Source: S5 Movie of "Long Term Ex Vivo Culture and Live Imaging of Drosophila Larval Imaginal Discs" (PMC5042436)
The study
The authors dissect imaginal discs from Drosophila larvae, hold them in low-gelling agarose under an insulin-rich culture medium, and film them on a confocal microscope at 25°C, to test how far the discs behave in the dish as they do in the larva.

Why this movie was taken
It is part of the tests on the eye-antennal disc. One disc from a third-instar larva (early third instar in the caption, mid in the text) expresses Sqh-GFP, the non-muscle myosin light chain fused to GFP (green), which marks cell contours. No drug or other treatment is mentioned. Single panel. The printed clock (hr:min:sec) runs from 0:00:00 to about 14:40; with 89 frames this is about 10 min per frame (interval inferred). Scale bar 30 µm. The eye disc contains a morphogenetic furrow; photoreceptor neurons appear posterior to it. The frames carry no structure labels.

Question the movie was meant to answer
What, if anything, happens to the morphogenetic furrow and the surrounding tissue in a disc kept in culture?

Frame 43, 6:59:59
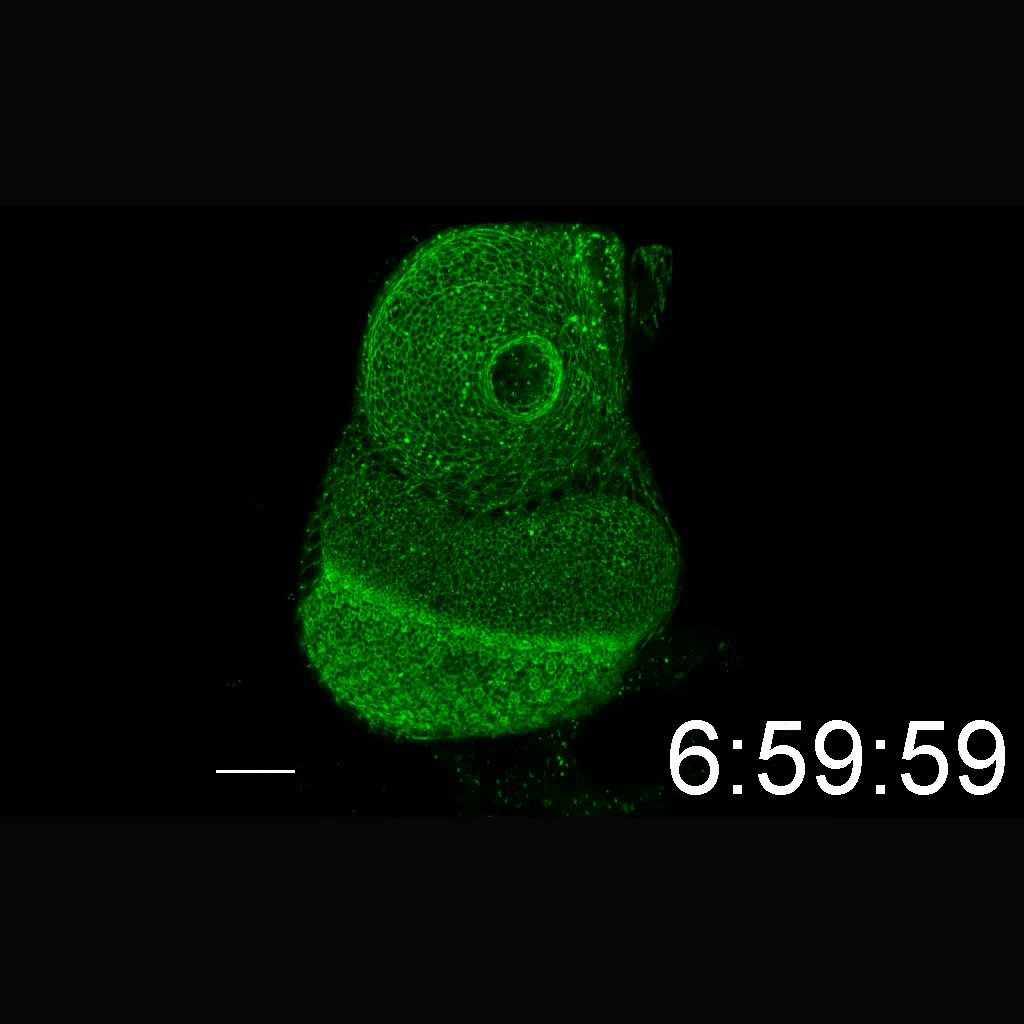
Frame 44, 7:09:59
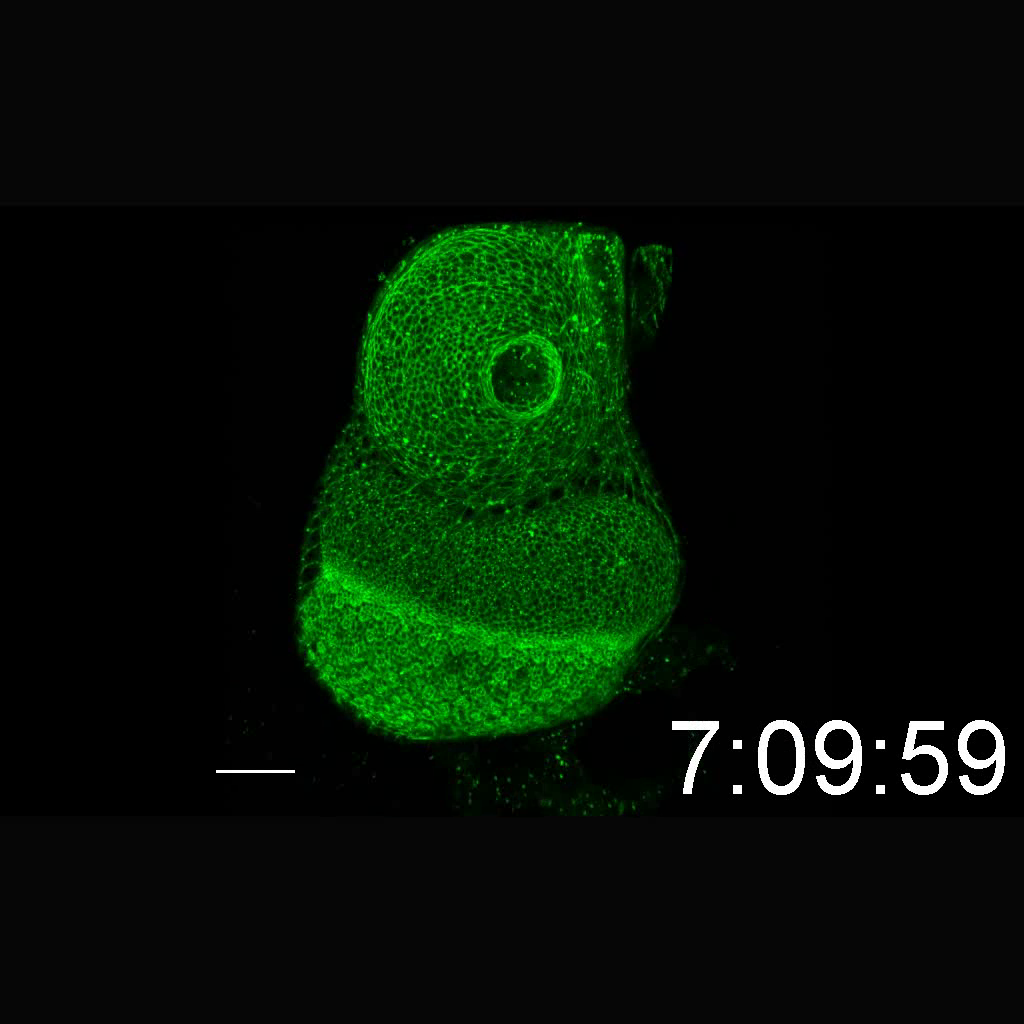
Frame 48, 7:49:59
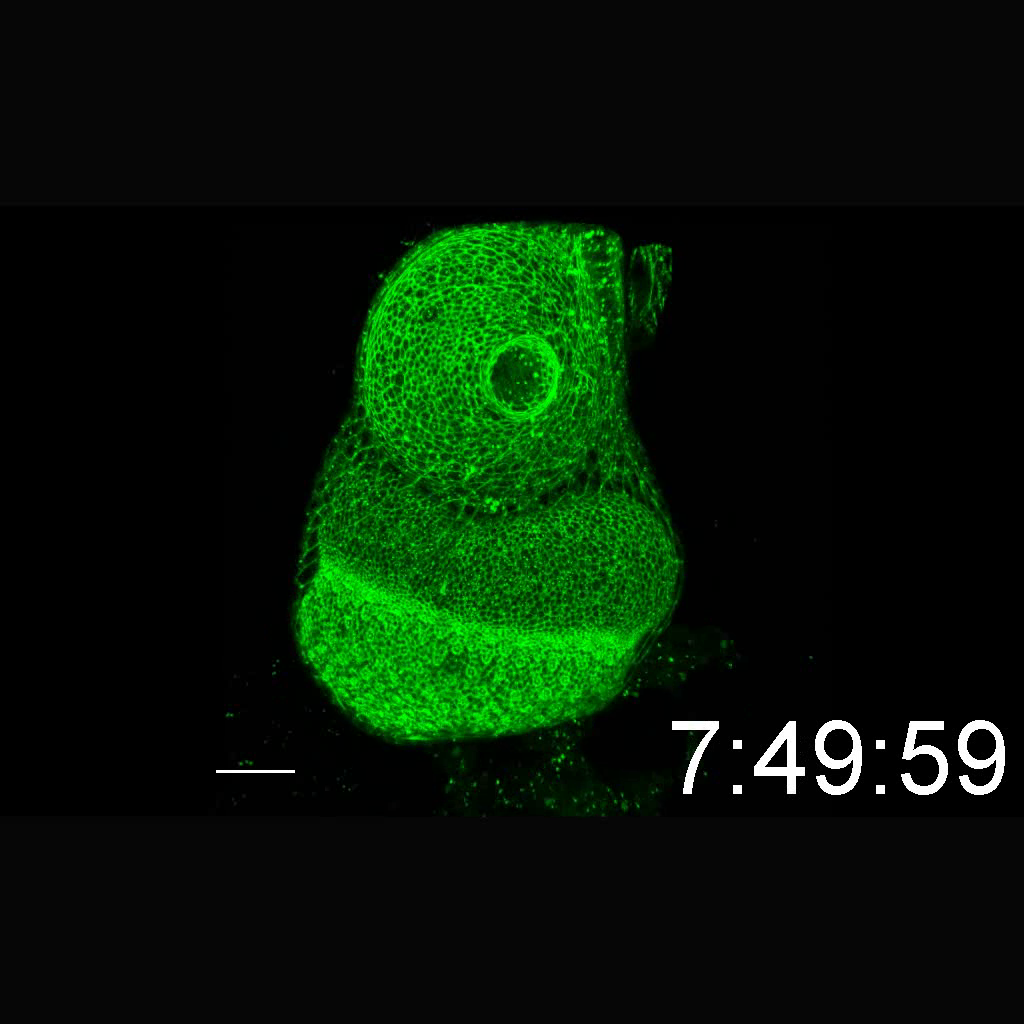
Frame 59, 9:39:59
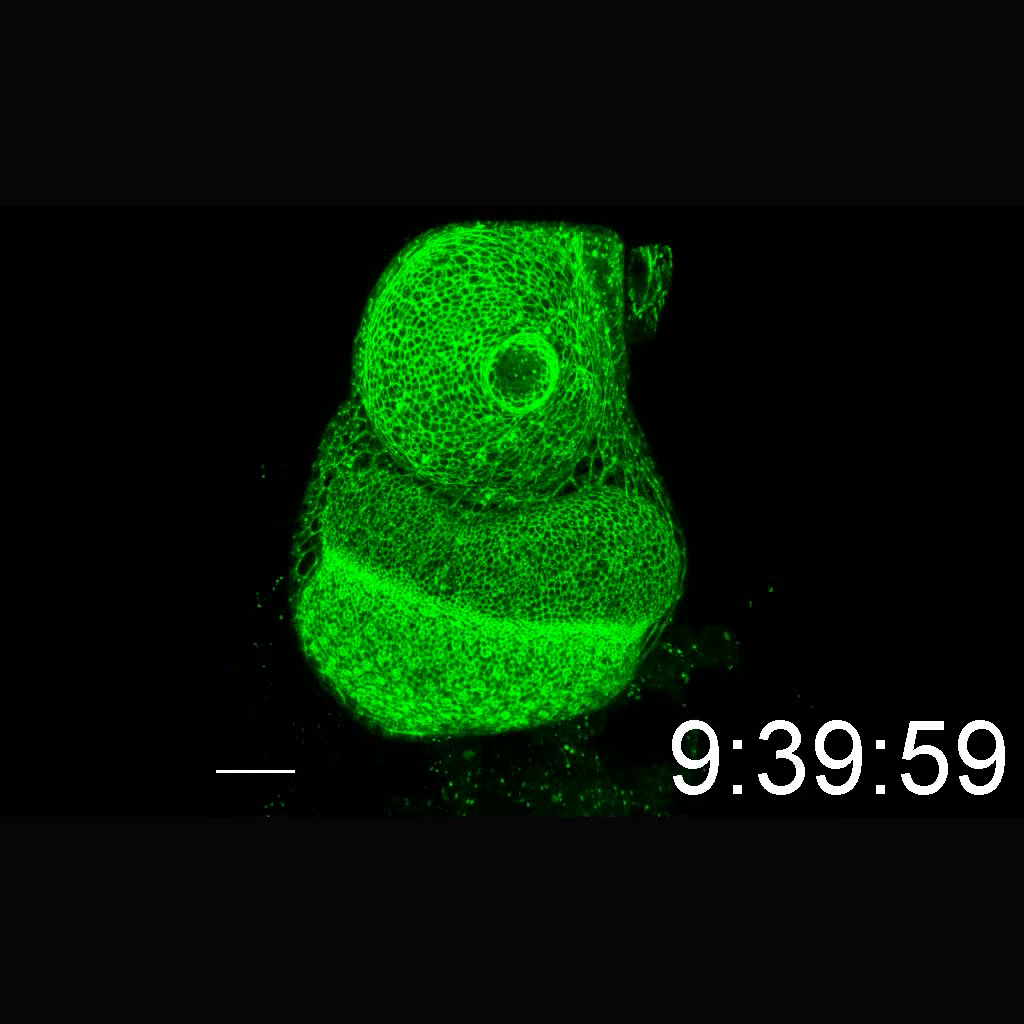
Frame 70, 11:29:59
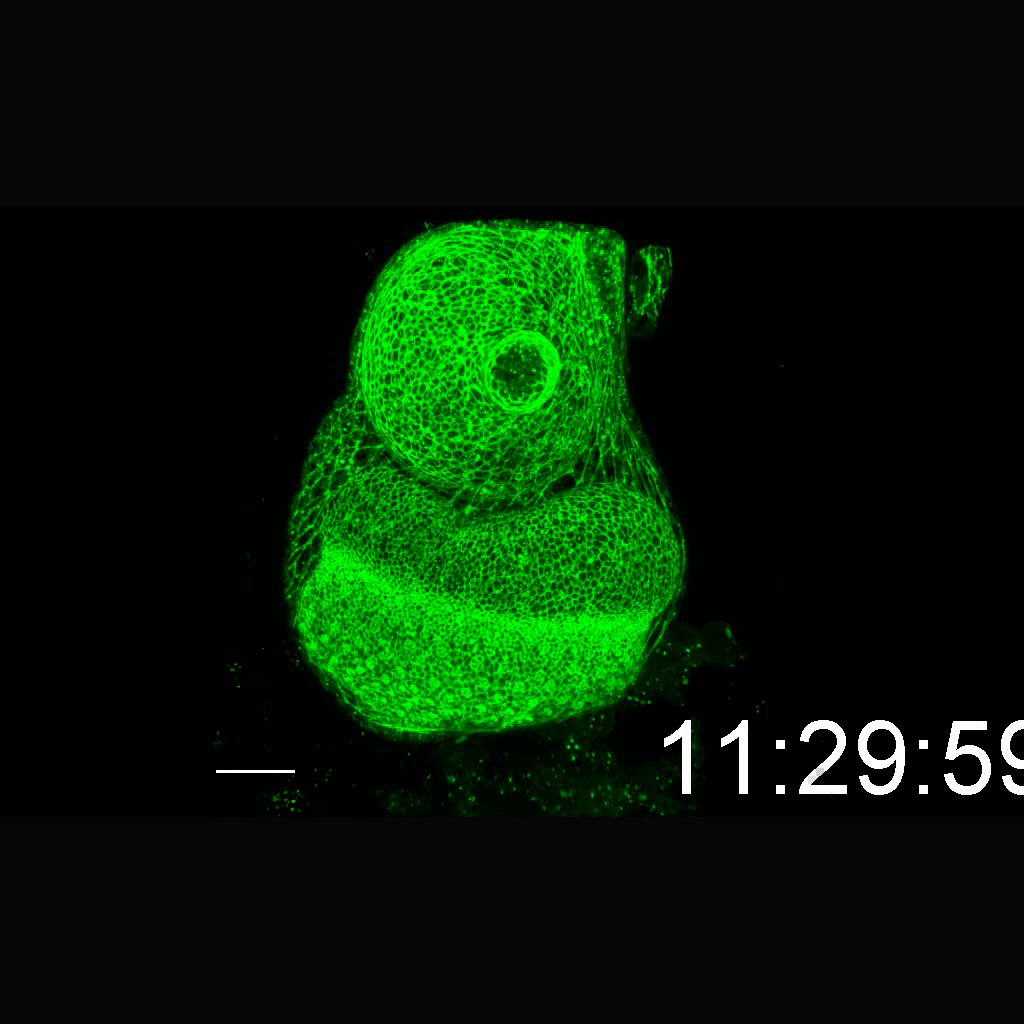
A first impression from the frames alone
Young myosin rings behind the front disappear and a ring-free fine mesh widens between the band and the older clusters. Seen: the scalloped row and closed rings directly behind the band are clear at 5:30-7:50, fade at about 8-11 h, and are replaced by an even mesh, while rings nearer the posterior margin remain. Known: preclusters normally become more organised as the furrow leaves them. Inference: the youngest clusters may come apart or lose myosin when the furrow stalls. Alternatively, the mesh may be cells that left the band without clustering, or interommatidial cells pushing in. Rising brightness near saturation and a change of depth could also hide the rings.

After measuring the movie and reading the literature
Newest eye-cell rings fade after furrow stalls
In the measured half of one cultured fly eye disc, the moving front of eye formation stopped gaining on the cells ahead of it about 8 hours in, and over the next few hours the myosin rings around the newest cell clusters faded into an even mesh, while some, but not all, rings further back stayed visible.

Three decisive tests could not be run: raw stacks to rule out a depth change, a cluster marker, and a second Sqh-GFP disc. What follows is therefore an observation in one disc, measured in its right half, with the cause untested.

Behind the morphogenetic furrow, cells gather into arcs and then rings outlined by myosin, the first form of ommatidia. Those rings are plain in the row nearest the band until about 9 h, then fade into mesh.

Tracking shows they do not merely fall behind. In the semi-automatic set the ring score falls in 6 of 6 young rings (mean 0.556 to 0.433, then 0.401; random tissue 0.39), while 5 of 5 older rings remain above 0.5. Hand-picked young rings also fall in 6 of 6, but so do 3 of 6 older ones. One semi-automatic young ring stays above 0.5, and hand-picked A and D keep or regain some score. Detections 12-48 px behind the band drop from 2.9 to 0.1 per frame, but counts 48-66 px behind also fall, from 1.8 to 0.2. The loss is clearest in the young zone, not confined to it.

The front stalls first. Against tracked cells ahead it gains about 5 µm by frame 48 (about 7:50) and nothing afterwards, although early tracking is weak. The gap to the young row then grows only from 10.4 to 13.2 µm, so the widening mesh is mostly ring signal lost in place.

Display artefacts are not the main cause: clipping is negligible, most loss follows the brightness step, and degrading one frame barely lowers the score. But the nearest bin loses rings at that step, and fine contrast later falls 14%. Sinking of cultured discs is documented, so depth remains a live rival, as does normal compaction of rings.

The best reading, about 45%, is a disc in decline whose newest clusters lose their myosin outline after the furrow stops. The paper's fixed discs show no size increase after 6 h and more cell death by 12 h, and it suspects laser exposure. Against a general stall, fixed discs add rows to 12 h and S4 appears to advance to 15 h.

The paper cites this movie only as furrow progression. The nearest paper, Gallagher et al., reports unexplained furrow slowing ex vivo with normal rosette maturation. What is left as new is the fading of the newest rings after the stall: modest, and mainly a caution about late frames of such cultures.

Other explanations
1. Depth or projection change, about 28%. Not testable without stacks. For: cultured eye discs often sink at the equator; texture changes from dotty to outlined at about frames 42-50; near-band counts drop at the same step and fine contrast falls 14% later. Against: counts in the 12-48 px zone stay 2.8-2.9 after the step until frame 59; no jump at the time of loss; 5 of 5 older semi-automatic rings unchanged.

2. Normal maturation with no new supply, about 22%. For: filled bright blobs further back late on; rings may compact, which would also explain falling posterior counts. Against: by eye young A-F become mesh rather than blobs, though A and D keep some score. No age-matched comparison was run.

3. Brightness or saturation, about 5%. Clipping is negligible, most loss follows the step, and the degradation test is small; the early near-band drop coincides with the step.

4. Front moves away leaving unclustered cells: true for part of the gap before frame 48, minor afterwards (7 px).

5. Cells between clusters pushing in: no segmentation, untested.

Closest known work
Nearest: PMC8863370 (Gallagher 2022, opened in passages). E-cadherin-GFP eye discs ex vivo; arcs become 5-cell rosettes within about 5 h; furrow movement slows progressively ex vivo, cause 'not known'; the equator may sink basally. Same: slowing furrow in culture. Differs: rosettes mature; no ring loss in the passages read. Left as new here: fading of the newest myosin rings after the stall, in one disc.

PMC5042436 (source, passages): furrow stop inferred at 36 h; no ring loss.

PMC8632910 (passages): myosin localises progressively to the cluster boundary as cells join; the opposite direction.

PMC2265552 (passages): lines, arcs and clusters depend on myosin II (citing Escudero 2007, not opened).

PMC12180983 (passages): furrow movement and clusters detectable in culture; warns of phototoxicity.

PMC10117938 (passages): nothing on ring loss found.

PMC5607902 (authors' protocol): not available.

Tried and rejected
Left-side band and margin detection jumped and was dropped, so left-side ring loss is by eye only. The first hand-picked ring score was noisy (single frames, young mean about 0.53 to 0.38-0.45; older 3 of 6 fall); its results are reported beside the semi-automatic set, not discarded. A splice at frames 61-62 (largest frame difference, 6.59) was rejected: no displacement, continuous appearance. The S4 front rate is not used because thresholds follow a brightening signal. Not run: age-matched ring comparison, cell segmentation, left-half detector count.

